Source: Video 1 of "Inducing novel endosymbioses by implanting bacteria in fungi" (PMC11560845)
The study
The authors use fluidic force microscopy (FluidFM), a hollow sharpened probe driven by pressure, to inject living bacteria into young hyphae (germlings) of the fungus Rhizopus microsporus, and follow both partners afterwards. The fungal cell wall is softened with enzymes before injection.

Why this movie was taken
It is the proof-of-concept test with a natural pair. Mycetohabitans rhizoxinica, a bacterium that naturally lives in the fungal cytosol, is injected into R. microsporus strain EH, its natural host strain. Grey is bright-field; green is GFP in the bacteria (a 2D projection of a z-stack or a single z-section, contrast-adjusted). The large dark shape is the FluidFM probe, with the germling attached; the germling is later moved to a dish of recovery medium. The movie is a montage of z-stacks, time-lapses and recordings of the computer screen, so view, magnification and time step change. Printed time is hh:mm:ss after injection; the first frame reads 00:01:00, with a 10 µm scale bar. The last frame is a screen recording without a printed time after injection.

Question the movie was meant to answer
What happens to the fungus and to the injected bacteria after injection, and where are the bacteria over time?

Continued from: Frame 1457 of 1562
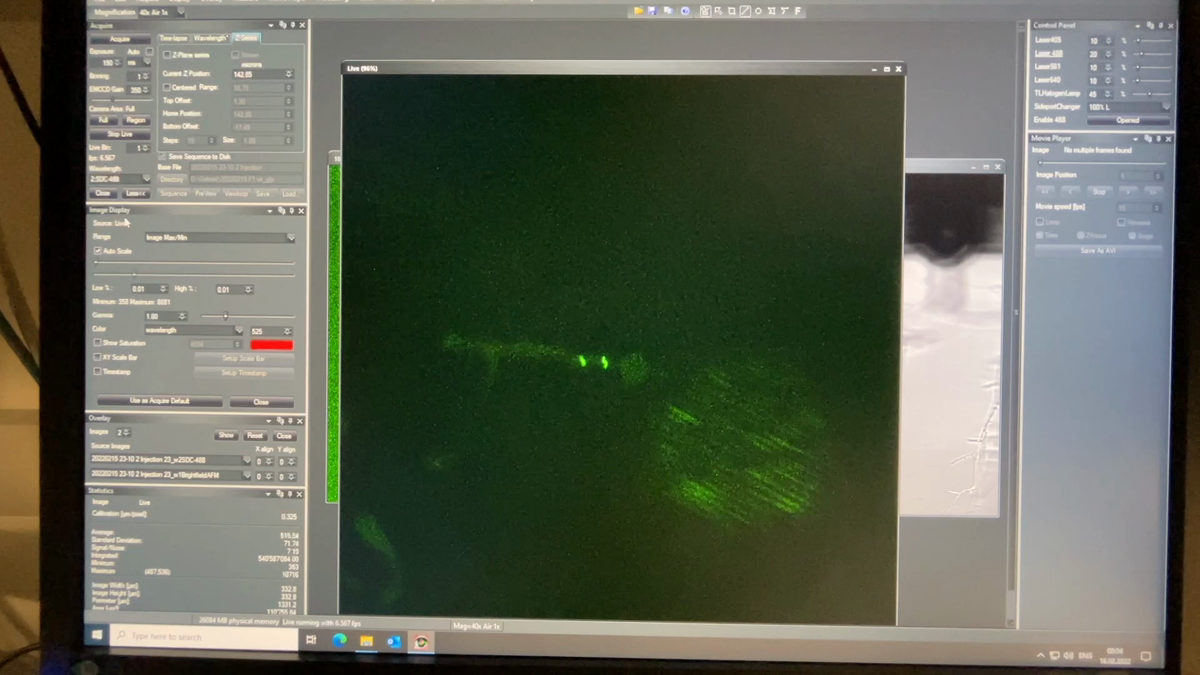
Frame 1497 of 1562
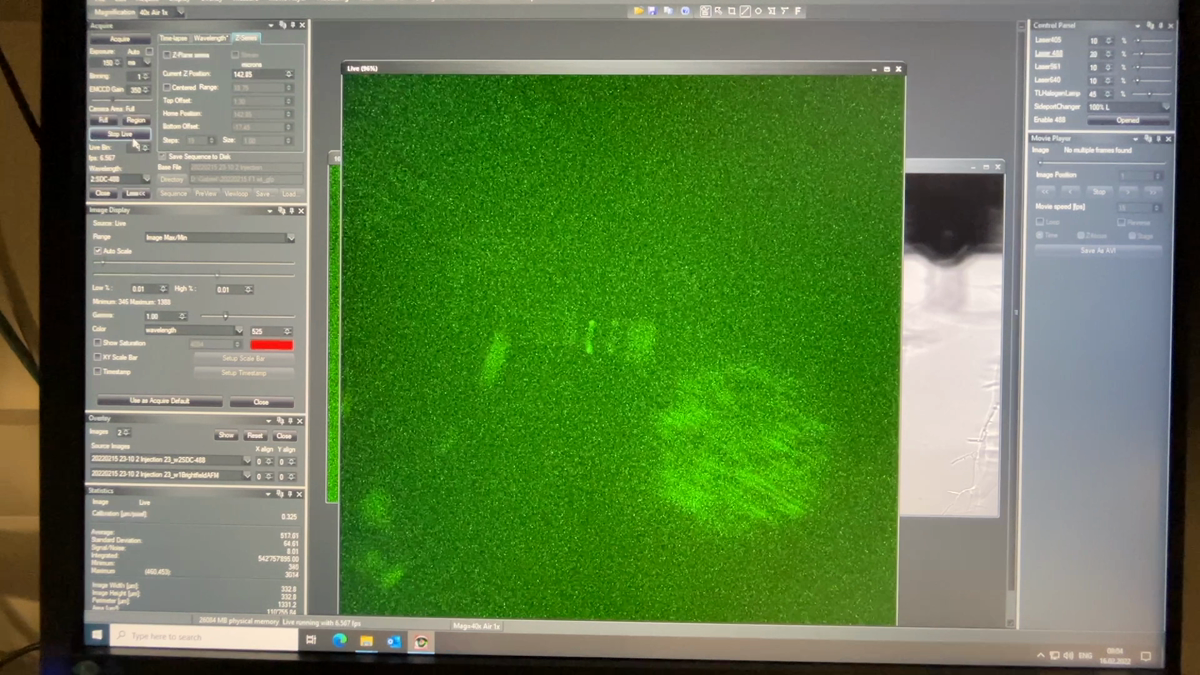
The fungus keeps the two GFP-labelled bacteria, or tight clusters, in the same place about 14 µm apart, so neither transport nor division is evident. Both compact spots draw out together into parallel bars, up to about 20 µm long, lying across the hypha, and then fade. Independent bacteria would hardly change in step, and such bars are wider than the tube, so this is defocus rather than growth, although the focus readout on the screen does not change.

The main hypha dims while its short side branch stands out, as expected if the branch reaches another depth. The overall brightening is not GFP release: the screen's mean intensity barely changes (about 516 to 518) while its peak falls from about 10,700 to 3,600, so the automatic display amplifies background. Bleaching could add to the spots' loss.

If one small source can smear this far, some streaks and angled arms I read earlier as rows of bacteria or branch points may have been blurred bacteria. The streaked disc could likewise be many defocused bacteria at another depth.

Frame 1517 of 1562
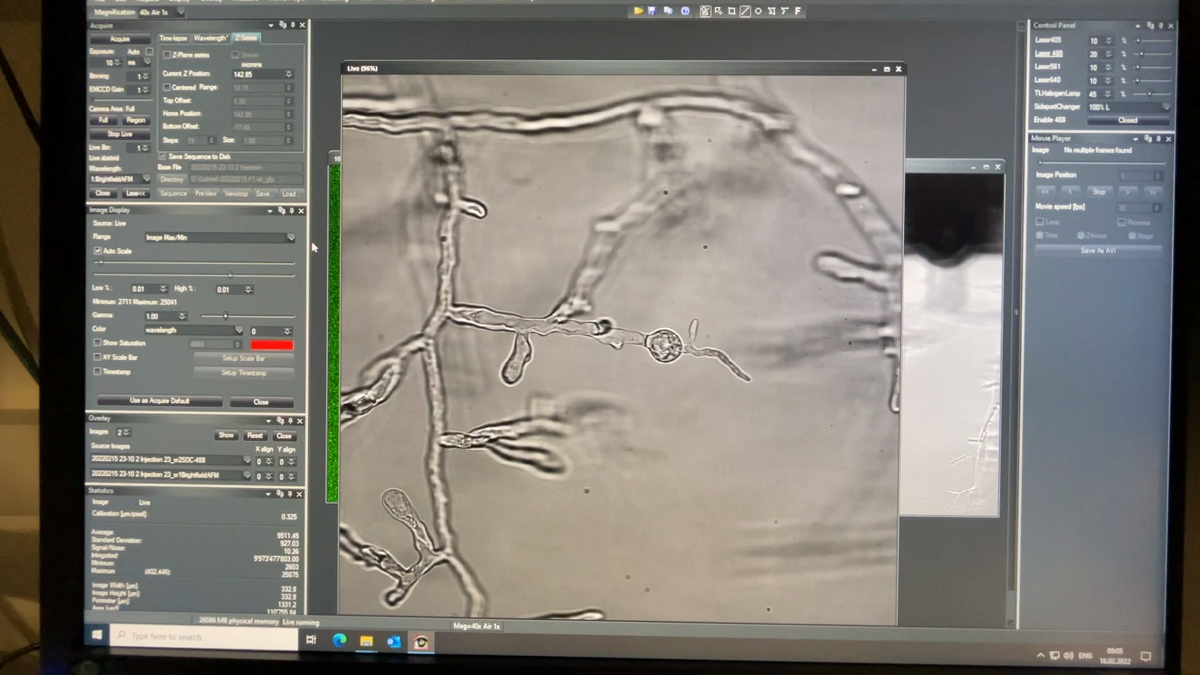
The fungus carries the two GFP-labelled bacteria, or tight clusters, in a narrow, pale stretch of hypha just before a spherical swelling, now that bright-field resolves the surroundings. Refocusing shrinks both bars back to compact spots with the same spacing, so their earlier fading was defocus, not bacterial loss, and neither transport nor division is seen.

The spacing of the main hyphae and side branches identifies this branch as the chain of swellings seen at low magnification, nearly half a millimetre from the probe. The glow seen on that chain therefore included at least two bacteria or clusters, not autofluorescence alone. The dim rounded body is a swelling about 20 µm wide, packed with granules or small vacuoles. A thin hypha with a short branch continues beyond it, so it is not a simple blurred hyphal end. It is probably an intercalary swelling or young chlamydospore, in which related fungi store cytoplasm; a separate germinated spore touching the hypha cannot be excluded. The pale stretch may have exported its cytoplasm, leaving the bacteria behind where transport is weak.

The diffuse glow follows the hypha and its club-shaped side branch, supporting autofluorescence, whereas the streaked disc has no matching cell, favouring out-of-focus light.

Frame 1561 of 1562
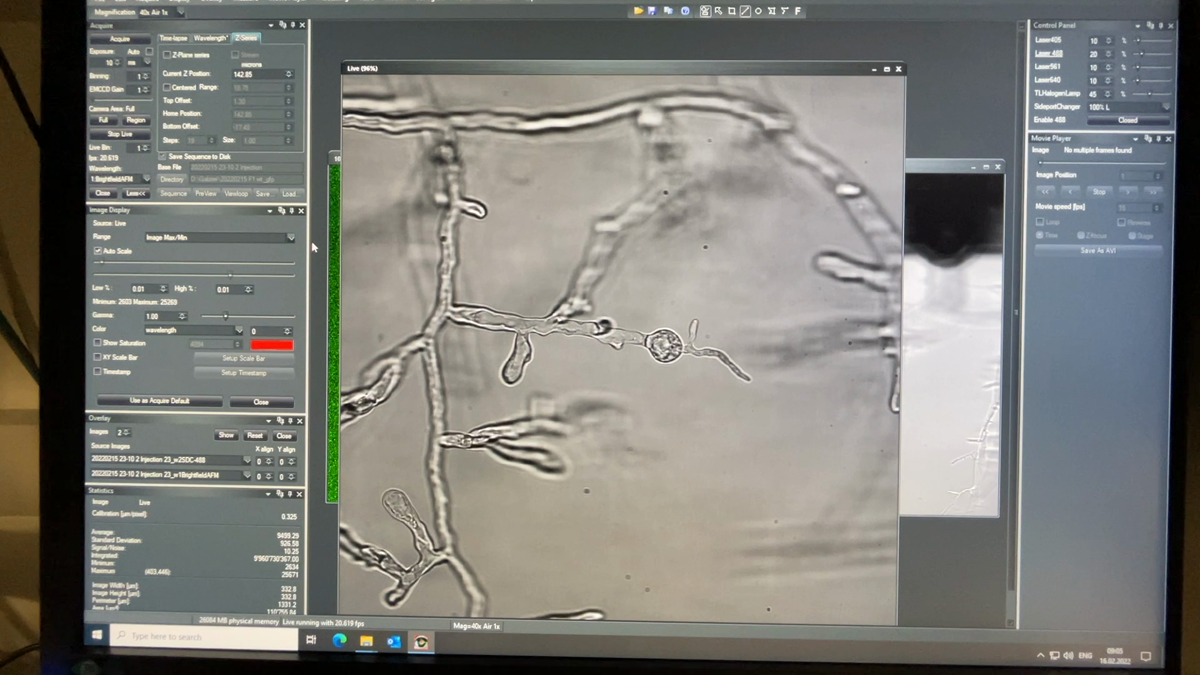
The fungus does not visibly change in this brief live bright-field view: the hyphae, club-shaped side branches and granular swelling keep their outlines, and no granule movement can be made out. At the 2.6 µm/min measured earlier, a tip would need seven or eight seconds to cross one 0.325 µm pixel, so this stillness does not show arrested growth. Fast bulk flow through the resolved hyphae seems unlikely just now, though filming a screen could hide fine streaming. Without GFP, the bacteria's place beside the swelling is inferred from the preceding fluorescence view.

The mixture of dense, granular side branches and paler stretches suggests cytoplasm is unevenly shared across an ageing network, probably leaving some bacteria in quiet segments. Overall, the movie shows that the injected fungus survived and built a branching mycelium, and that some labelled bacteria persisted and travelled with it, probably carried by the host's motors together with cytoplasmic flow. It makes one bacterial division in the swollen end likely, but does not prove it, and it does not show a lasting, inherited symbiosis.

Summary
The fungus is a turgor-driven tube whose cytosol feeds growing tips; injected bacteria move about in that cytosol. One minute after injection the germling has kept its contents. GFP-labelled bacteria lie in both arms by 16 minutes, and a faint spot shows in the swollen end at 22. Between 41 and 48 minutes a probable septum closes off that end, with bacterial signal on both sides. A new hypha emerges beside the probe by about 1:00 and becomes a stunted, branched cluster. The sealed end, probably the original spore body, swells and at 4:35 germinates; its main hypha averages about 2.6 µm/min and reaches about 150 µm by 5:25. One GFP signal roams this compartment for hours, brightens, elongates and by 9:35 is two. Both lie about 180-220 µm along the main hypha at 10:05 and then leave view. The magnified sequence replays these same events. By about 15 hours the mycelium spans much of 1.3 mm, with GFP at several sites. The last 40x views place two compact signals beside a granular swelling.

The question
The movie answers much of it. Fungal survival is clear: the germling stays intact (frame 1), grows long hyphae (frame 745) and forms a mycelium (frame 1425). Bacterial location is answered in outline: bacteria begin near the puncture, reach both arms and the swollen end (frames 109–313), travel down a new hypha (frames 691–706, replayed in frames 1030–1159) and appear far from the probe (frames 1165 and 1517). Many remain in the probe, and those in the branched cluster stay put. Division is likely once, in the swollen end, where GFP rose about threefold before one signal became two of about equal size; projection and focus keep this short of proof. Overall multiplication is not shown, because initial numbers are unknown and distant glow may include autofluorescence. Bacterial viability and inheritance through spores are not shown either.

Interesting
First, the sealed swollen end, not the punctured region, produced the dominant hyphae, and its bacterial signal appeared before or just as the septum closed. The septum may have rescued a healthy compartment together with one or two founder bacteria. I am fairly sure of the order, unsure of the cause: wounding, enzymes or a response to bacteria. Mock punctures, buffer injections and septum dyes would test it.

Second, bacteria visited the mouth of the main hypha and turned back, waited five hours, then ran up to about 165 µm in ten minutes, if identities hold. That is poorly explained by growth-driven flow alone. Companion movies show two-way motion faster than the flow and slowed by a dynein inhibitor, so motor transport is likely; confidence is moderate. Imaging every second with dynein inhibitors and inert beads would separate motors from flow.

Third, late bacteria sit in a pale segment beside a granular swelling. If this is a chlamydospore, the stretch could be a dead end or a staging site for storage with the host. Confidence is low. Wall and nuclear stains, bacterial viability reporters and regrowth of isolated swellings would test it.

